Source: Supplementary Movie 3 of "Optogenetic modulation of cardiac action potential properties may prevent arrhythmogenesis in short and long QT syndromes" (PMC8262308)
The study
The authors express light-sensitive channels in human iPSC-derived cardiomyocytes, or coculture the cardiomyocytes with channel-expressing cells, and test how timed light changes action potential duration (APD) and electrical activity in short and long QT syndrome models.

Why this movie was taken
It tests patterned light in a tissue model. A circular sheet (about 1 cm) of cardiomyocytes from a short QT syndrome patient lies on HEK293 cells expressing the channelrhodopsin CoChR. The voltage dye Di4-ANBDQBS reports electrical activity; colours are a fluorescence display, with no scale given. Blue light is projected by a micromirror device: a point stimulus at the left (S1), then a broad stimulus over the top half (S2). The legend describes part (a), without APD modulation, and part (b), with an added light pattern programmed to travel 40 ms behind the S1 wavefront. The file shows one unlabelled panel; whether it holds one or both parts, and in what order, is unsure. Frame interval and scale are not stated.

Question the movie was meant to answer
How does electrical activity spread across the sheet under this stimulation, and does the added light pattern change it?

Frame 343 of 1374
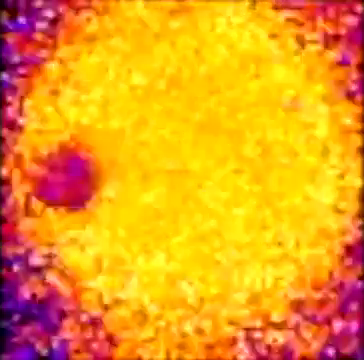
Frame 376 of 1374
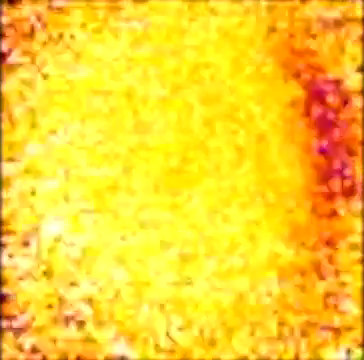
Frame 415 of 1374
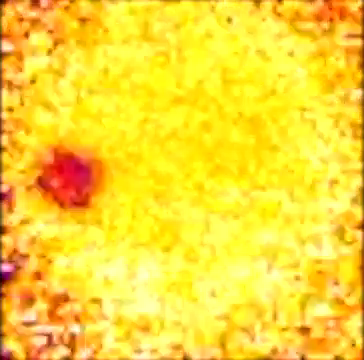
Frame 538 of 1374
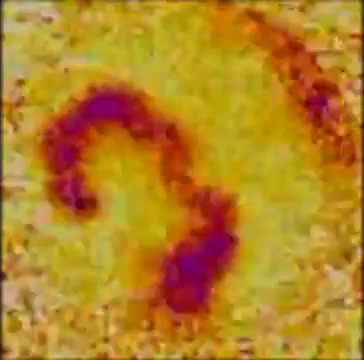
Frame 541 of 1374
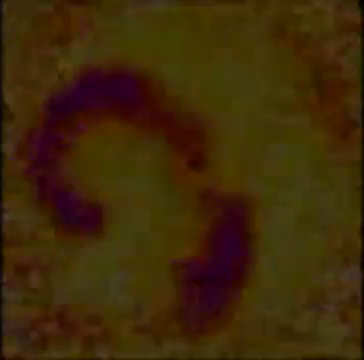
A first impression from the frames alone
The break in the spiral arm may travel with the wavefront instead of sitting at one fixed weak spot. Seen: at 503 the advancing inner wave is already in two pieces, one left of centre and one at lower left, with an unexcited-looking gap between them. At 541 a gap separates the upper arc from the lower segment near the centre. My notes put a similar gap at 511-514, with rejoining by 520, and read it as a fixed weak site. Inference: with a turn of about 25 frames, 503 lies about 13 frames before the phase of 541. At roughly a twentieth of the field per three frames, the front would move about a fifth to a quarter of the field in that time, close to the offset between the two gaps. The break could therefore arise upstream and be carried along by the front as paired free ends. It would then be a transient wavebreak that heals, and a possible route to several spirals.

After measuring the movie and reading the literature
Spiral wave breaks where heart cells recover slowest
In one sheet of short-QT heart cells the rotating wave breaks at two separate places rather than one carried gap, and the place where it skips a beat is the patch whose electrical signal already lasted longest during ordinary pacing.

What could not be tested comes first: there are no raw voltage records, no later turns and no other dish, and the last gap (541) is seen only while the film fades.

The broken spiral arm is real. The weakest point of the arm falls to 0.52 of the active signal at frame 502, lower left, and to 0.30-0.38 near the centre at 511-514. The same measure on four paced beats never fell below 0.98 in 28 measurements.

The proposed link between the gaps fails. On both turns that showed a lower-left dip, the arm became whole again before the central gap opened: 1.05 at 505, and 0.94-1.02 at 529-535. A single gap would have had to outrun the front, 11.6 against 7-8 pixels per frame. Part of the idea survives: once open, the central gap rides with the front for about 56 pixels and heals by 520.

At the centre, one patch skipped one beat out of four turns. It fired after intervals of 27 frames or more, missed while its upstream neighbour fired at 25, then fired after 49. The tissue beyond was reached round it. I then asked whether this patch was special before the spiral began. On three paced beats its signal lasted longest in the sheet: 9.8 frames against 8.2 elsewhere, with only 3 of 944 equal-shaped patches as long. The paper's own plot puts the refractory period of unlit short-QT sheets near 155 ms, close to my estimate of one turn, 155-165 ms. Incomplete recovery is therefore the likely cause, by inference.

Several results go against or limit this. Low paced amplitude also marks the patch (AUC 0.903). The duration maps agree only weakly between beats (r 0.21-0.36), and duration rises toward the image centre, so thickness or optics may contribute. The weakening on the fourth turn lies just outside the patch. The lower-left zone has ordinary duration and never skips a beat; its crossing time simply grows, 3.4, 5.3, 7.8 and 8.1 frames, for an unknown reason. An undimmed frame I had used as support for the fourth turn may belong to the third.

The source figures stop before the breaks or show other measures, and the passages read do not describe them. Skipped beats where tissue recovers more slowly than a spiral turns are already modelled (PMC4935945). What is left as new is one example in a human short-QT sheet, at a site that earlier paced beats pointed to.

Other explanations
1. One gap carried from 502 to 511/541 (first reader). For: the central gap does ride with the front for about 9 frames once open. Against: arm whole at 505 and 529-535; the jump from (116,251) at 502 to (157,195) at 508 needs about 11.6 px/frame against a front at 7-8; the lower-left dip returned within 4 px. 5%.

2. Permanent dead obstacle at the centre. For: recurring location. Against: normal peaks on 4 S1 beats and 3 of 4 turns; 28 of 28 S1 arm measurements unbroken. 3%.

3. Rate-dependent structural weakness (poor coupling, thinner tissue). For: low S1 amplitude also predicts the patch (AUC 0.903); best fits the lower-left delay, where duration is ordinary (26th-41st percentile on S1 at (115,250)). Not excluded: 20% as the main cause at the centre, about 50% at lower left.

4. Display or optical artefact. For: the patch is at (179,181), the image centre is (182,180); duration and amplitude both change toward the centre. Against: a fixed optical fault cannot remove one beat only, or disturb timing beyond it. 5%.

5. Lasting effect of S2 light; its lower edge lies near y 180-185 (frame 433). Against: the long-duration patch was there before S2, on three S1 beats. Not directly testable. 3%.

6. Spatially discordant alternans. Fits short-long intervals; too few turns to separate from recovery-limited block, and the two overlap.

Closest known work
Nearest opened: PMC4935945 (passages read), simulation: a spiral faster than the refractory period of a heterogeneity gives every-second-wave block there, and the block area then spreads. Same: local skipped beats at slow-recovering tissue. Left as new: one experimental example in a human short-QT cell sheet, with the site predicted by signal duration mapped before reentry.

PMC11458432 (passages read): cultured cardiac tissue, rapid pacing, calcium signals; local slowing leads to block and a spiral pair. Differs: pacing, not the arm of an existing spiral that rejoins.

PMC13441843 (passages read): model; a patch of intermittently inactive cells breaks a front, with partial reconnection. Differs: model, random inactivation.

PMC8262308 (source, text searched and figures viewed): same recording; no wave break described.

PMC6195347, PMC6004038, PMC10729946: search openings only, not opened; spirals in cardiac cultures. Fibrillatory conduction around rotors in monolayers is established knowledge; the searches did not bring up a primary paper.

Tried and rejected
Withdrawn: my assignment of file frame 1 to turn 4 (a check does not support it) and recovery-limited block at the lower-left zone (ordinary duration there, no skipped beat). Maximum-amplitude map for turn 4 was spoiled by window edges. Automatic undimming failed and was replaced by a brightness gain; 538 keeps a raised background. Some lower-left peaks in a check fell in wrong turn windows; a check upstrokes are used. Durations during turns 1-2 contain invalid negative values and are not used. Phase-singularity tracking, which the first reader asked for, was not run: about eight samples per turn of compressed colour video.

